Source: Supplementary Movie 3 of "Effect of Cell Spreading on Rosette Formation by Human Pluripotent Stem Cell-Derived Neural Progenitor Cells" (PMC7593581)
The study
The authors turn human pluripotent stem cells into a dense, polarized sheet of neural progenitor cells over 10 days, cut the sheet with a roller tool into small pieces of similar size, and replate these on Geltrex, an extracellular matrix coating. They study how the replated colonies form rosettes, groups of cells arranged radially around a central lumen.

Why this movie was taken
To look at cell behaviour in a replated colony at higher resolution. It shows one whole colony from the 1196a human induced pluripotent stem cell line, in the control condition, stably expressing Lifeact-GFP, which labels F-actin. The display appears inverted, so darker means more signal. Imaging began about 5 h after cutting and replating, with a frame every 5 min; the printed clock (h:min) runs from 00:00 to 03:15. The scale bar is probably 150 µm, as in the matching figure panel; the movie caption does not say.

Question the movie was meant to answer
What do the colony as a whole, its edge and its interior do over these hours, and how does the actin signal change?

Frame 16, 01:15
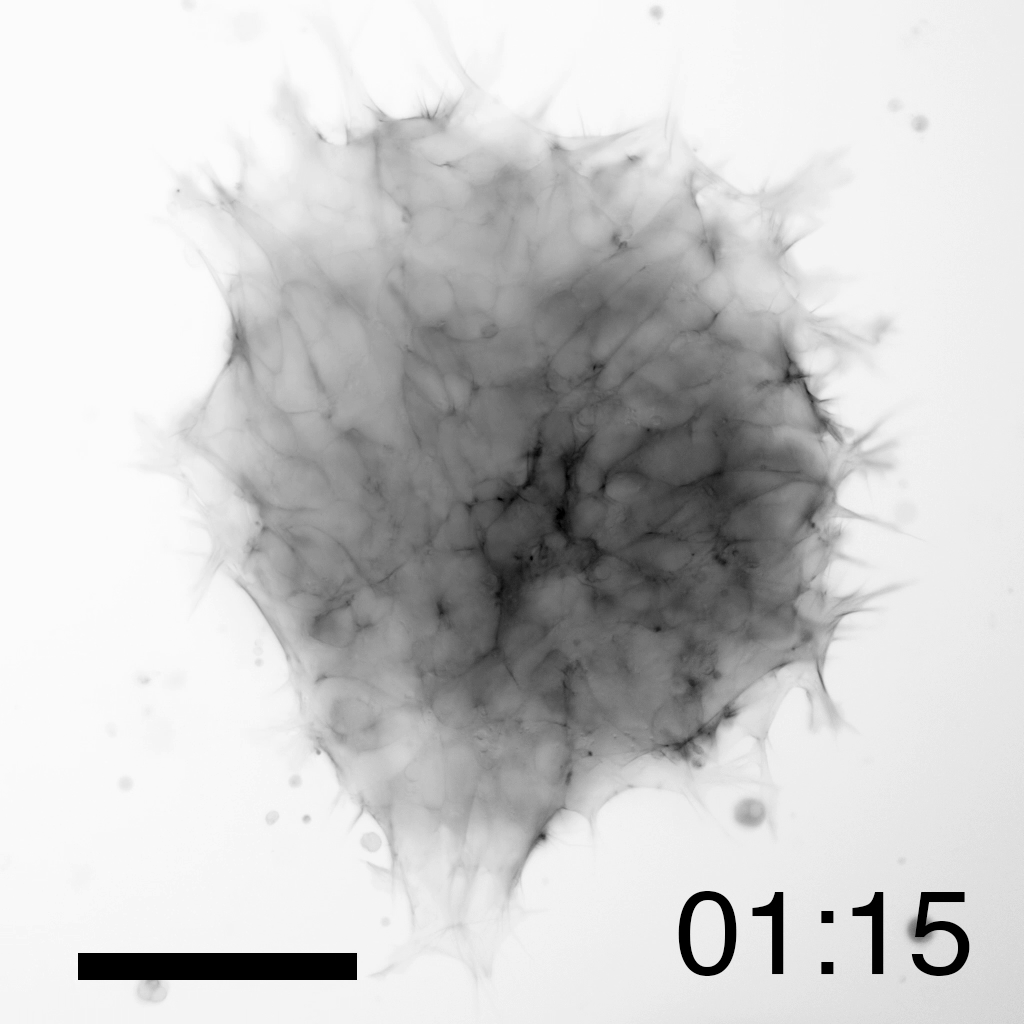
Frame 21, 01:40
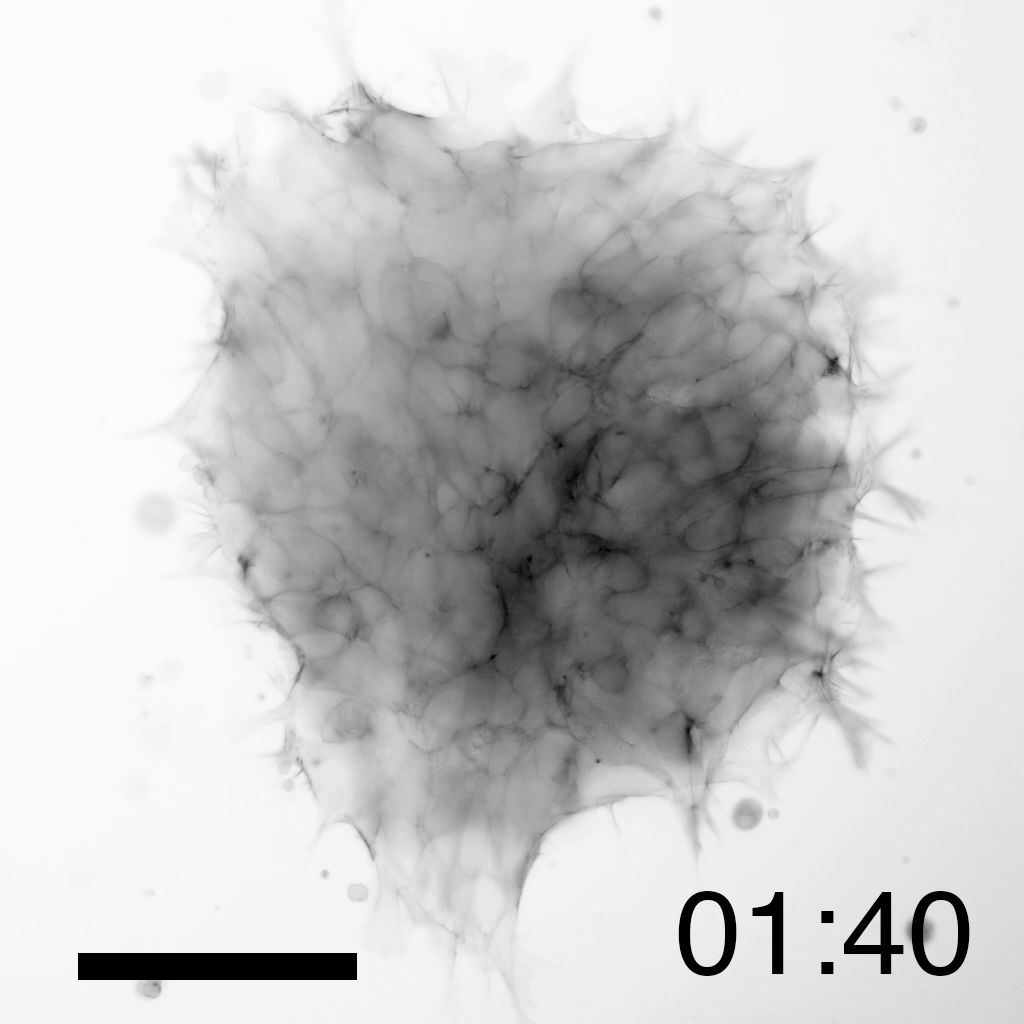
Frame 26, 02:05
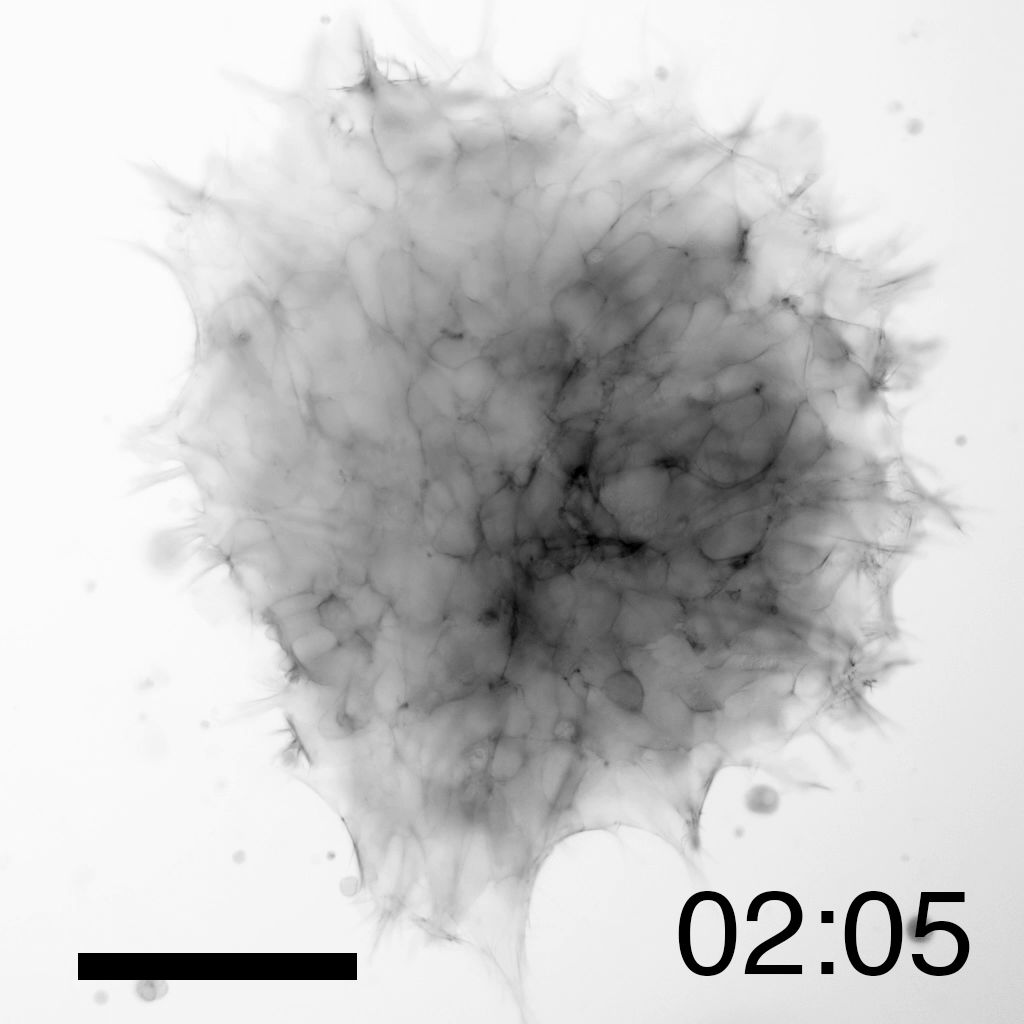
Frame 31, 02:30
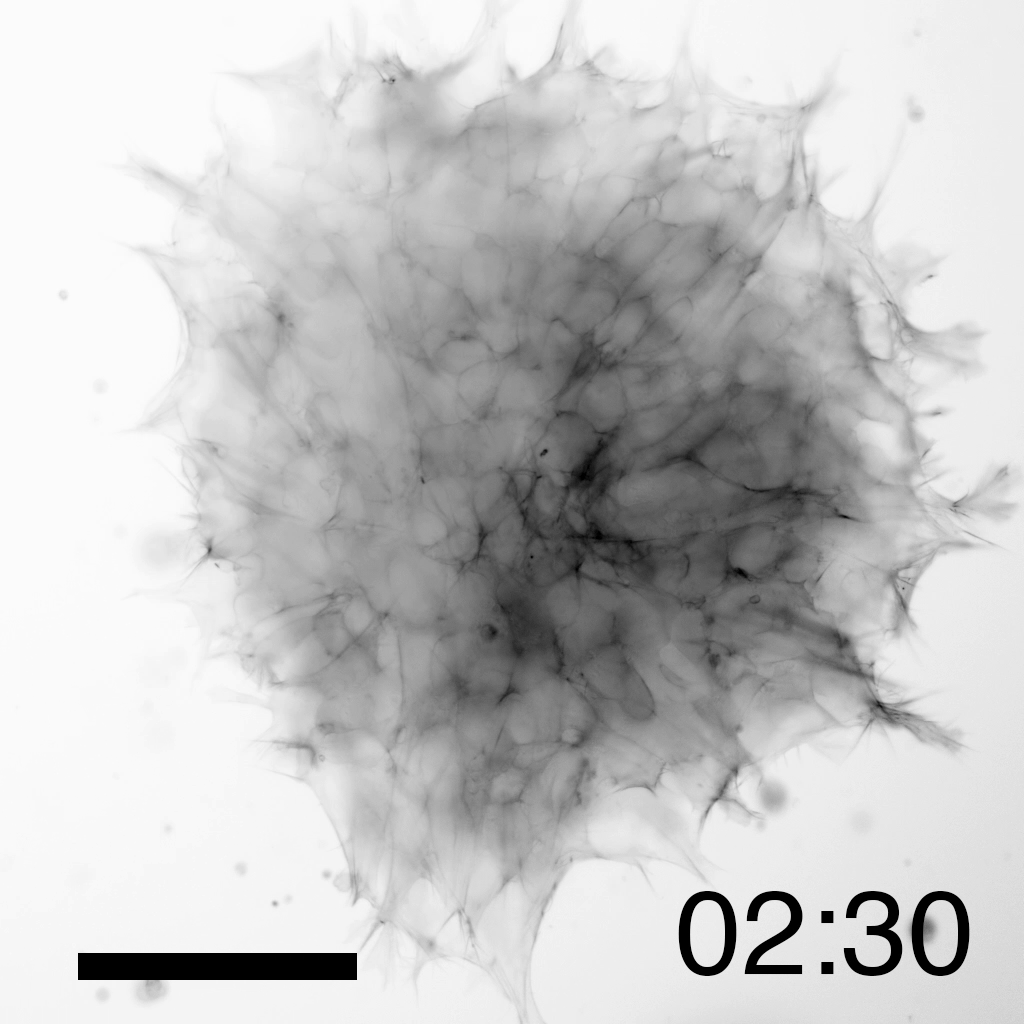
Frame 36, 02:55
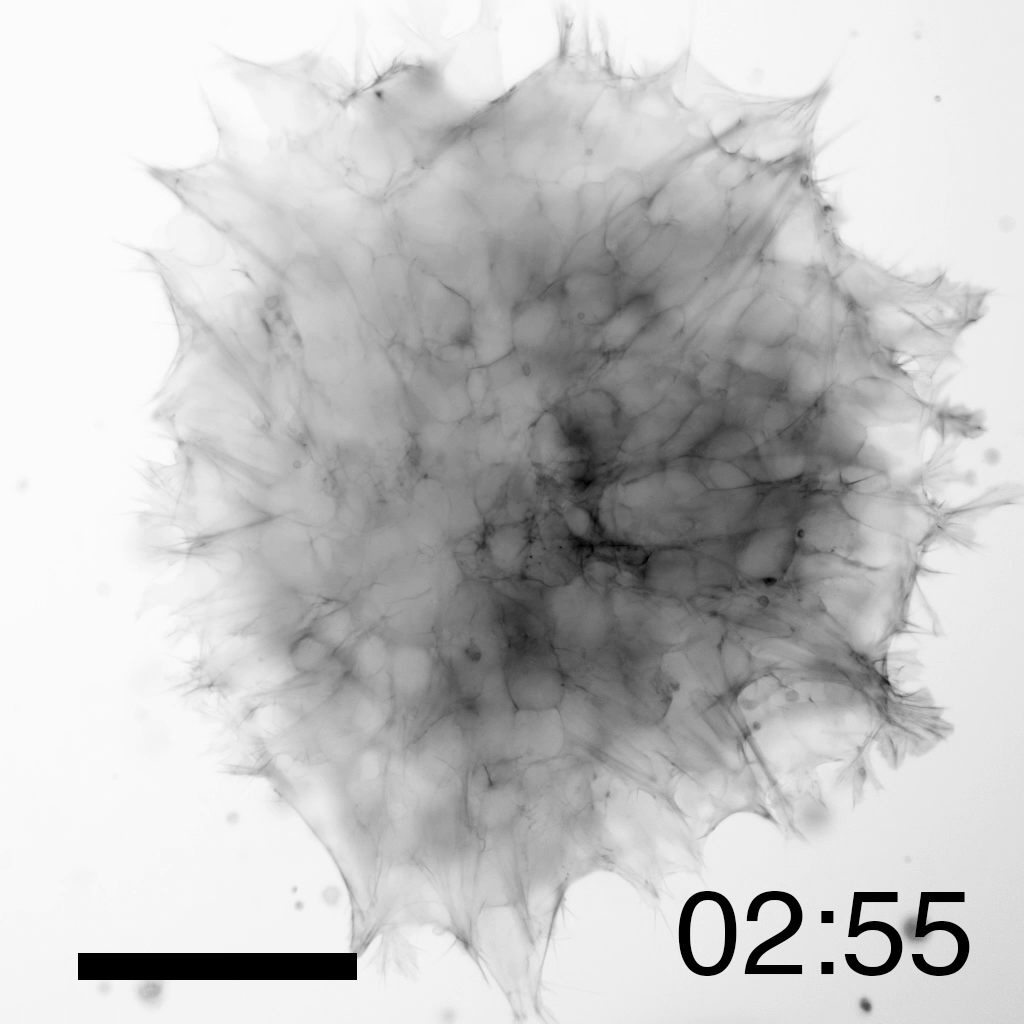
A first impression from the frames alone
The pale oval enlarges about fourfold in length with a smooth boundary and then stops growing. The oval lengthens from about 20 µm at 01:10 to about 80 µm by 02:45, then changes little to 03:15. Its boundary stays smooth while neighbouring outlines rearrange. A fluid pocket, a very spread cell, an overlying cell or a gap in the upper cell layers could look like this. Faint texture inside and its grey level suggest tissue above or below it, so it is not a hole through the colony. The plateau matters because fluid inflation and stretching predict different volume histories.

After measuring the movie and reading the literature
A pale patch opens in a spreading colony
In one spreading colony of human neural progenitor cells, one small pale patch opens beside the actin-rich centre and lengthens about threefold, but the reported 80 µm oval also takes in a neighbouring zone, and the patch's later gain in area (though not its lengthening) is about what the expanding tissue around it would give.

What cannot be tested comes first: the movie is a single projected actin channel, so depth, membrane continuity, nuclei and fluid are unknown, and there is 1 patch in 1 colony. None of the four other movies opened gives an independent colony at this resolution.

The pale patch is real. It appears at 01:10 as a small lens on a dark junction right of the actin focus, with no focus jump. The authors' magnified crop of the same colony shows that the late 'oval' holds two zones: the original patch and a greyer zone with a vesicle-like cluster. The cluster travels 37 µm right while the patch's left tip barely moves. From frame 24 it lies almost entirely outside the strict patch mask but inside the loose outline. The 80 µm therefore belongs to a composite outline. The patch itself grows from about 15 to 44-46 µm and from 147 to 633 µm2. These values depend on threshold, and looser masks mix in neighbours at the start.

The colony spreads from 0.079 to 0.126 mm2, so I measured tissue expansion from landmarks outside the patch. Between frames 15 and 20 the tissue expands 1.13-fold and the strict patch 2.9-fold: the onset is not passive stretch. Between frames 24 and 39 the tissue expands 1.46-fold (1.40-1.51) and the patch 1.42-fold (1.26-1.45 at other cut-offs): its later gain in area needs no special mechanism. Against simple passive stretch, the patch lengthens 1.6-fold in that time with little change in width, whereas the tissue's largest stretch is 1.29. The left of the colony expands similarly (1.34, 1.27-1.41), so this flank is not clearly exceptional.

The plateau is weak. After frame 34 area changes by 1.02 to 1.24 depending on cut-off and length still rises. Tissue expansion slows as well (1.06), so slowing cannot separate inflation from stretch.

I favour, at about even odds, a junction separation or uncovered lower cell that then widens with the tissue. A single elongating cell is the main rival, and a fluid pocket is possible. The interior retains most signal, so it is not a hole through the colony.

The source paper reports spreading and basal enlargement but not this patch in the passages and figures opened. Elongation of cells in spreading colonies is known (PMC7850623). What is left is one unexplained rapid onset, seen once.

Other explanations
1. One cell spreading, elongating or coming into focus (about 25%). For: late lengthening beyond tissue stretch, similar ovals nearby, rising sharpness as the colony thins (2.1 to 4.7). Against: about 640 µm2 exceeds the paper's basal cell areas (up to about 150 µm2, Fig 4D), though those are basal confocal sections of other samples. No nucleus can be identified.
2. Fluid pocket (about 12%). For: lens with pointed tip at a junction and x2.9 area in 25 min. Against: no volume evidence; later area matches tissue expansion. Slowing does not discriminate, since tissue expansion also falls to x1.06 (1.05-1.09) for fr34-39.
3. Focus or outline artefact (about 8%). For: 80 µm depends on threshold. Against: P is traced in 25 frames with no focus jump at onset.
4. Rosette lumen, or other (about 5%). The paper's lumens are actin- or PODXL-rich foci; P is pale and beside the focus.

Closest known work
PMC7593581 (source, opened in passages): nearest. Same colony, spreading and basal enlargement of inner rosette cells; does not discuss this patch.
PMC7850623 (opened in passages): spreading epithelial colonies elongate mainly through cell elongation. Same: shapes lengthen as colonies expand. Differs: other epithelial lines, no rosettes, no opening patch.
PMC10656516 (opened in passages): hydraulic microlumens in adhered lipid vesicles. Same: pockets opening at contacts. Differs: artificial and fluid-driven; fluid not shown here.
PMC13478634 and PMC5364273: abstracts only; gaps in zebrafish skin and surface-cell expansion in embryos.
Left as new: only the fast onset of one pale patch beside the actin focus, n = 1.

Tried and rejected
Whole-oval segmentation with loose thresholds, and steepest-edge segmentation: leak into neighbours. Dense flow from a ring around P (area x2.18 fr15-39, wider rings x1.7): not independent because it includes P's edges, replaced by outside landmarks. Plateau as a test of inflation: rejected, both because it is weak and because tissue expansion slows too. Purely passive stretch: not sufficient, since onset is too fast and late lengthening too large. Neighbour oval 239 to 297 µm2 (frs 24-38) is only modest support, as several of its frames leaked. Focus jump and through-hole: not supported. Literature searches for interior gaps in neural rosettes gave no match.

